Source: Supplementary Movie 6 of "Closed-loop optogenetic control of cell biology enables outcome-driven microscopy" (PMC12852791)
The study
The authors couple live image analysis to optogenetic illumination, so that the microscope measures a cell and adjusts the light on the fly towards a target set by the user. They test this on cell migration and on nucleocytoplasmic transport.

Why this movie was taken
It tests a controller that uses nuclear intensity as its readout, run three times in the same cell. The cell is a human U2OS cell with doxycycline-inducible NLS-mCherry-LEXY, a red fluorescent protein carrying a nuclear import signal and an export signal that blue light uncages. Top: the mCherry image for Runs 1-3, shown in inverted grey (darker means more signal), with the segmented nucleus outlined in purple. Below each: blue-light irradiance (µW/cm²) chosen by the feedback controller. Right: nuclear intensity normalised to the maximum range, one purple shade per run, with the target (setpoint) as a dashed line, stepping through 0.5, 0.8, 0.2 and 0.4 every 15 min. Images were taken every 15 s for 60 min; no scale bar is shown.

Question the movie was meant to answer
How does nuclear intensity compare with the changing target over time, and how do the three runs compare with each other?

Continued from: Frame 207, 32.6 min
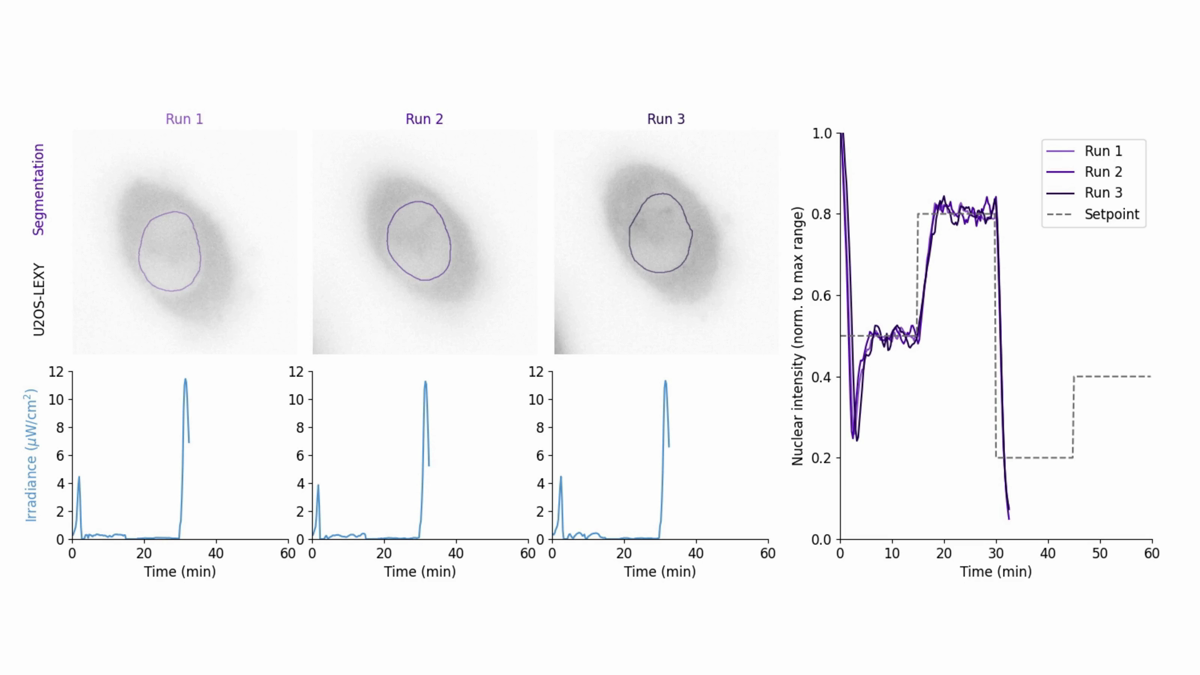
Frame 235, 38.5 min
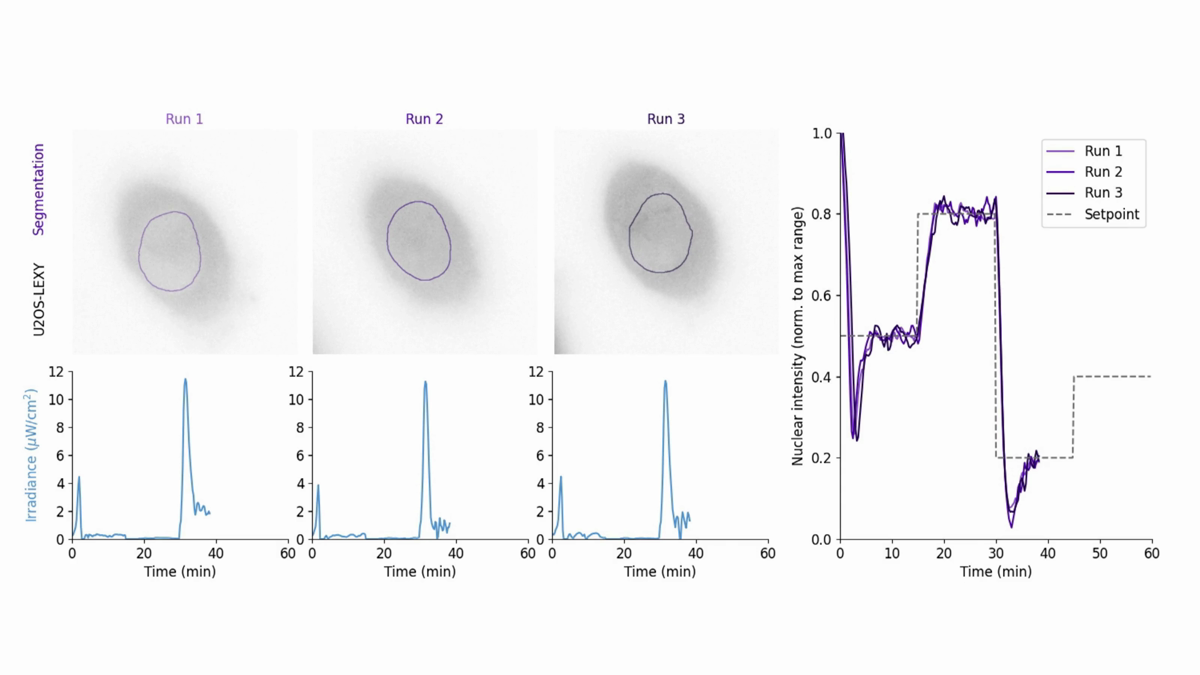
Import has overtaken CRM1 export again, refilling the over-drained nucleus to the 0.2 target in all three runs. The traces bottom at about 0.03-0.08 near 33 min, lowest in Run 2 and highest in Run 1, then climb to 0.18-0.21 by about 36.5 min and level off. mCherry-LEXY becomes almost evenly dense across the nuclear border in Runs 2 and 3, while Run 1's nucleus stays slightly paler than its nearby cytoplasm. The turn comes while the light is falling but still on, so importins and leak from the loaded cytoplasm can overtake a weakening export without waiting for darkness.

This recovery is slower than after the first undershoot, when the light went almost to zero for a while. Here some light persists for much of the refill, so CRM1 export probably keeps opposing import.

Holding 0.2 takes roughly 1-2 µW/cm², several times the input at 0.5, as expected if a scarcer nuclear pool needs a larger open LOV2 fraction to balance import. Run 1 settles near 2 with little swing, whereas Runs 2 and 3 pulse between nearly zero and about 1.5-2, yet their normalised levels converge: different light histories reach the same target.

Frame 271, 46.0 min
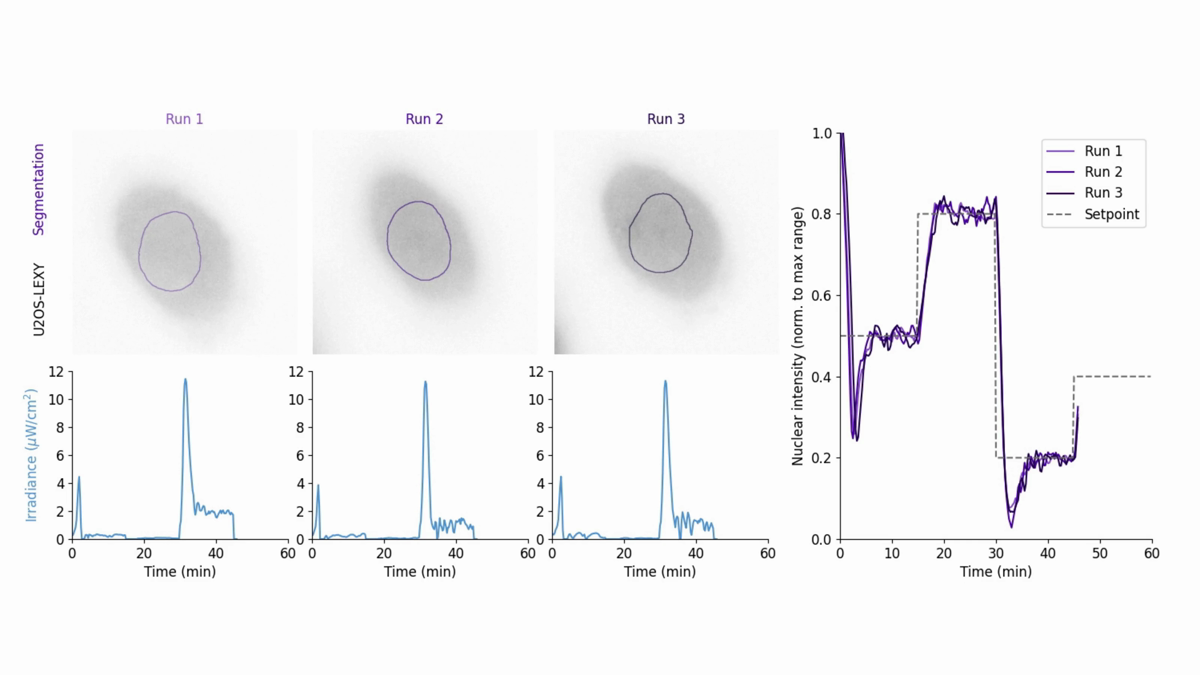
Import has just been released again: nuclear mCherry-LEXY climbs from 0.2 to about 0.30-0.33 within a minute of the target rising to 0.4 at 45 min. The light drops from about 1-2 µW/cm² to essentially zero in all three runs, so LOV2 is probably refolding and taking the export signal away from CRM1. This climb starts at least as fast as the one at 15 min, consistent with a larger cytoplasmic pool for importins to draw on.

Before the step, import and export held the nucleus within about 0.02 of 0.2, with density nearly even across its border. Runs 2 and 3 pulsed less over time, their light staying mostly around 1-1.5 while Run 1 stayed near 2. That gap lasted, and Run 1's nucleus was also held at a lower density relative to its cytoplasm than in Runs 2 and 3. The same normalised 0.2 therefore asked for deeper depletion in Run 1, which probably explains its extra export drive without any loss of export capacity.

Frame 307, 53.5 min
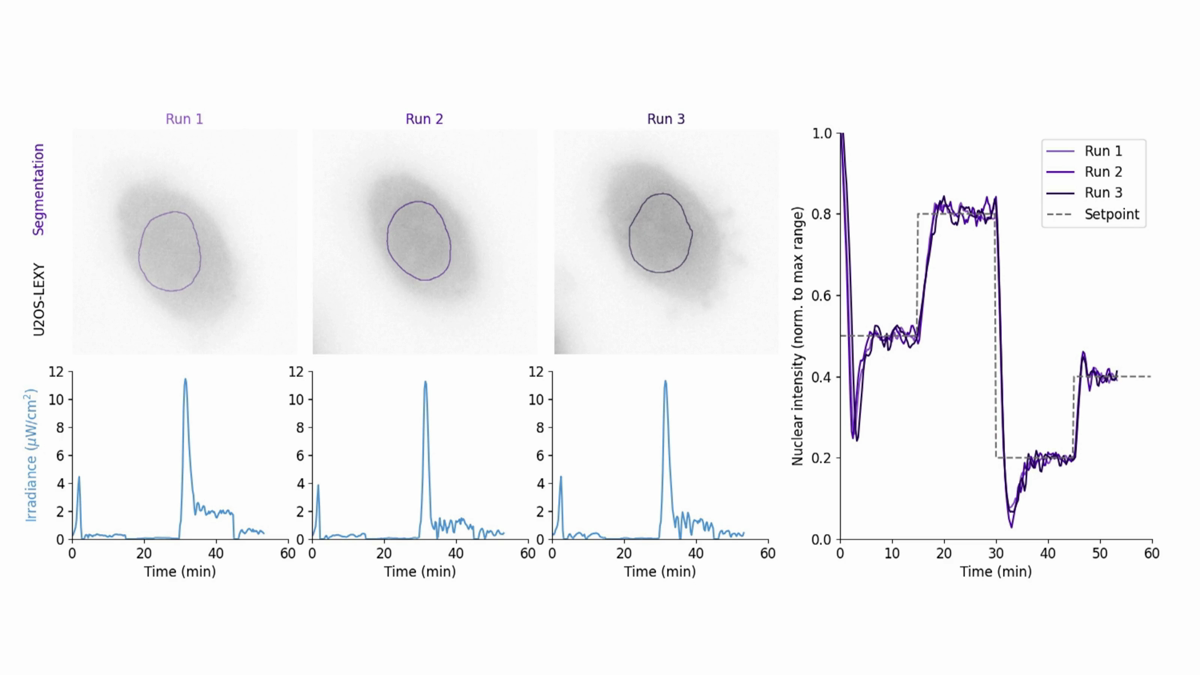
Import has refilled the nucleus past the 0.4 target, and CRM1 export has pulled it back into balance in all three runs. The nuclear traces peak at about 0.44-0.46 near 47 min, Run 2 dips to roughly 0.37, and all stay within about 0.02 of target from around 51 min.

The climb ran at up to 0.05 per 15 s, against about 0.03 after the 15 min step, although more LOV2 had to refold first. Import probably scales with the larger cytoplasmic pool, carrying more reporter inward before the returning light can reopen LOV2 and restore export, which explains the larger overshoot.

Holding 0.4 takes roughly 0.4-0.6 µW/cm², between the inputs for 0.2 and 0.5, so higher nuclear levels again need less export drive. Run 1's extra light demand has largely disappeared, which argues against a lasting loss of export capacity.

Run 3's cell extends small irregular protrusions, perhaps blebs or ruffles, as it did briefly near 6, 31 and 37 min, yet its nuclear balance holds.

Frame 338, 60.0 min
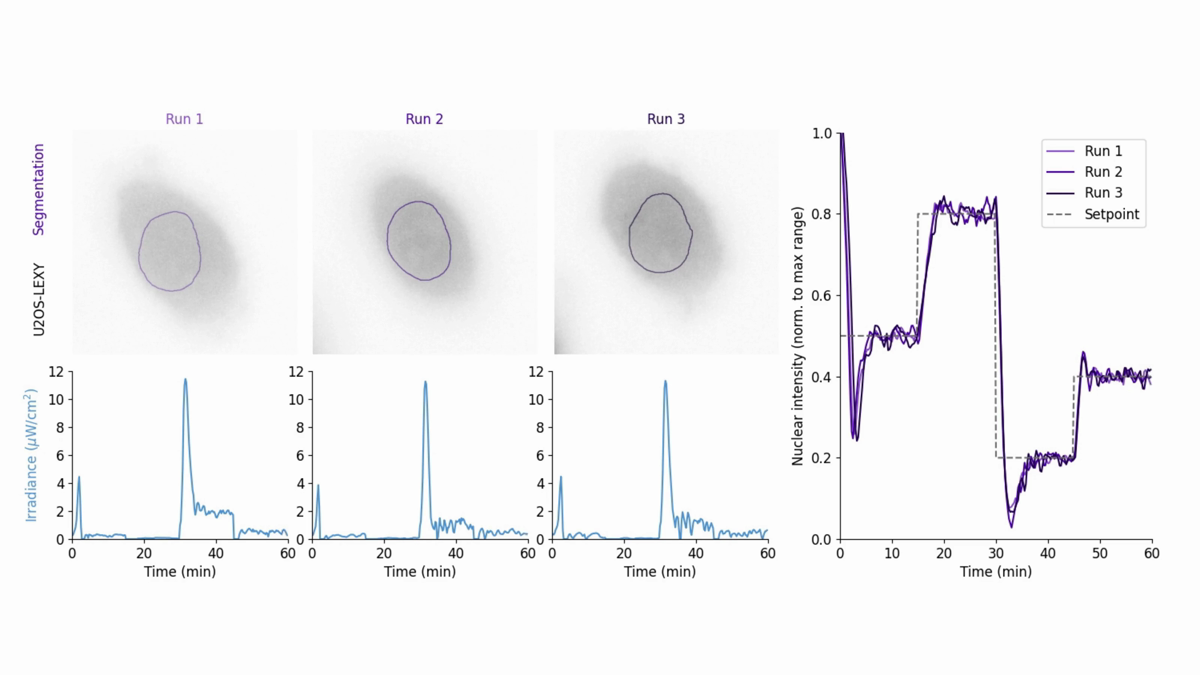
Import and CRM1 export stay matched to the end, holding nuclear mCherry-LEXY within about 0.03 of the 0.4 target in all three runs. Dim light continues at roughly 0.2-0.8 µW/cm², with a brief fall close to zero in Run 3 near 58 min, and probably keeps a small, renewed fraction of LOV2 open. Run 3's protrusions withdraw by about 57 min, leaving a smoother margin, without a sustained shift in nuclear level, so this brief change in cell shape did not upset transport.

Across the hour, the runs follow every target closely once settled and differ mainly during transitions, especially in the first descent. Whole-cell mCherry signal shows no net decline within any run while the nuclear share falls and recovers, so redistribution, not bleaching or synthesis, accounts for the changes. Overshoots follow the stored effect of earlier light: LOV2 refolding and pore transit lag behind the correction. Repeated convergence, despite different light histories and probably different reporter loads, shows that this shuttling is reversible and tunable.

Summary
Importins carry NLS-mCherry-LEXY into the nucleus, while blue light, by uncaging its export signal, lets CRM1 carry it out. Nuclear level reflects the balance, and feedback sets only the export side. At 0 min import dominates and the nucleus is more than twice as dense as the cytoplasm. Export then drains it past 0.5 to about 0.25 by 2.5-3.3 min. Once the light goes off, import refills it, and dim light holds 0.5 from about 7 min, with the nucleus still roughly 25-50% denser than the nearby cytoplasm. After 15 min, with almost no light, import takes 3-4 min to reach 0.8. After 30 min, light peaking near 11 µW/cm² drives export past 0.2 by about 31.7 min, down to 0.03-0.08 near 33 min, and recovery takes until about 36.5 min. After 45 min, import overshoots 0.4 to about 0.45, then settles by 51 min. Cytoplasm and nucleus change reciprocally while whole-cell signal shows no net decline, which supports reversible transport over bleaching or synthesis. Delays in LOV2 refolding and pore transit probably cause much of the overshoot.

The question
Nuclear intensity follows every target, lagging for minutes after each step and then staying mostly within 0.03. It undershoots strongly on both descents (5.9 and 38.5 min), slightly overshoots 0.8, and briefly overshoots 0.4 (60.0 min). The three runs nearly superimpose, although the cell's total signal rises from Run 1 to Run 3. They differ mainly in the first descent, where Run 3 lags by under a minute as its light rises later, in the size of small fluctuations, and in the light required, notably Run 1's at 0.2. The movie answers clearly for this cell; the full traces at 60.0 min show it best. It cannot show whether other cells behave alike, and equal normalised levels need not mean equal nuclear-to-cytoplasmic ratios.

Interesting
1. Holding light rises steeply as nuclear level falls: about 0.1 or less at 0.8, 0.2-0.4 at 0.5, 0.4-0.6 at 0.4 and 1-2 µW/cm² at 0.2. Export may need a larger open LOV2 fraction as the nuclear pool shrinks and the cytoplasmic pool feeds import. Target order is an unlikely cause: in the study's Supplementary Movie 7, another cell needed about the same light at 0.5 whether it came from above or below, and again far more at 0.2. Confidence in the trend is high, in the cause moderate. Test: hold fixed irradiances in random order and measure both compartments.

2. Doubling the light around 31 min did not visibly speed nuclear loss, about 0.12 per 15 s, and the first descent, at no more than 4.5 µW/cm², reached 0.10-0.11. LOV2 opening may be saturated, leaving CRM1 or pores limiting. Confidence is moderate because the pool was shrinking and light kept changing. Test: give graded light steps from the same starting level, with and without partial CRM1 inhibition by leptomycin B.

3. Run 1 needed more light at 0.2, but not clearly at 0.4. Its nucleus was held paler relative to its cytoplasm there than in Runs 2 and 3, so its 0.2 probably demanded deeper depletion because each run is scaled to its own range. Confidence is moderate. Test: repeat runs in shuffled order, with absolute calibration, using the nuclear-to-cytoplasmic ratio as the readout.

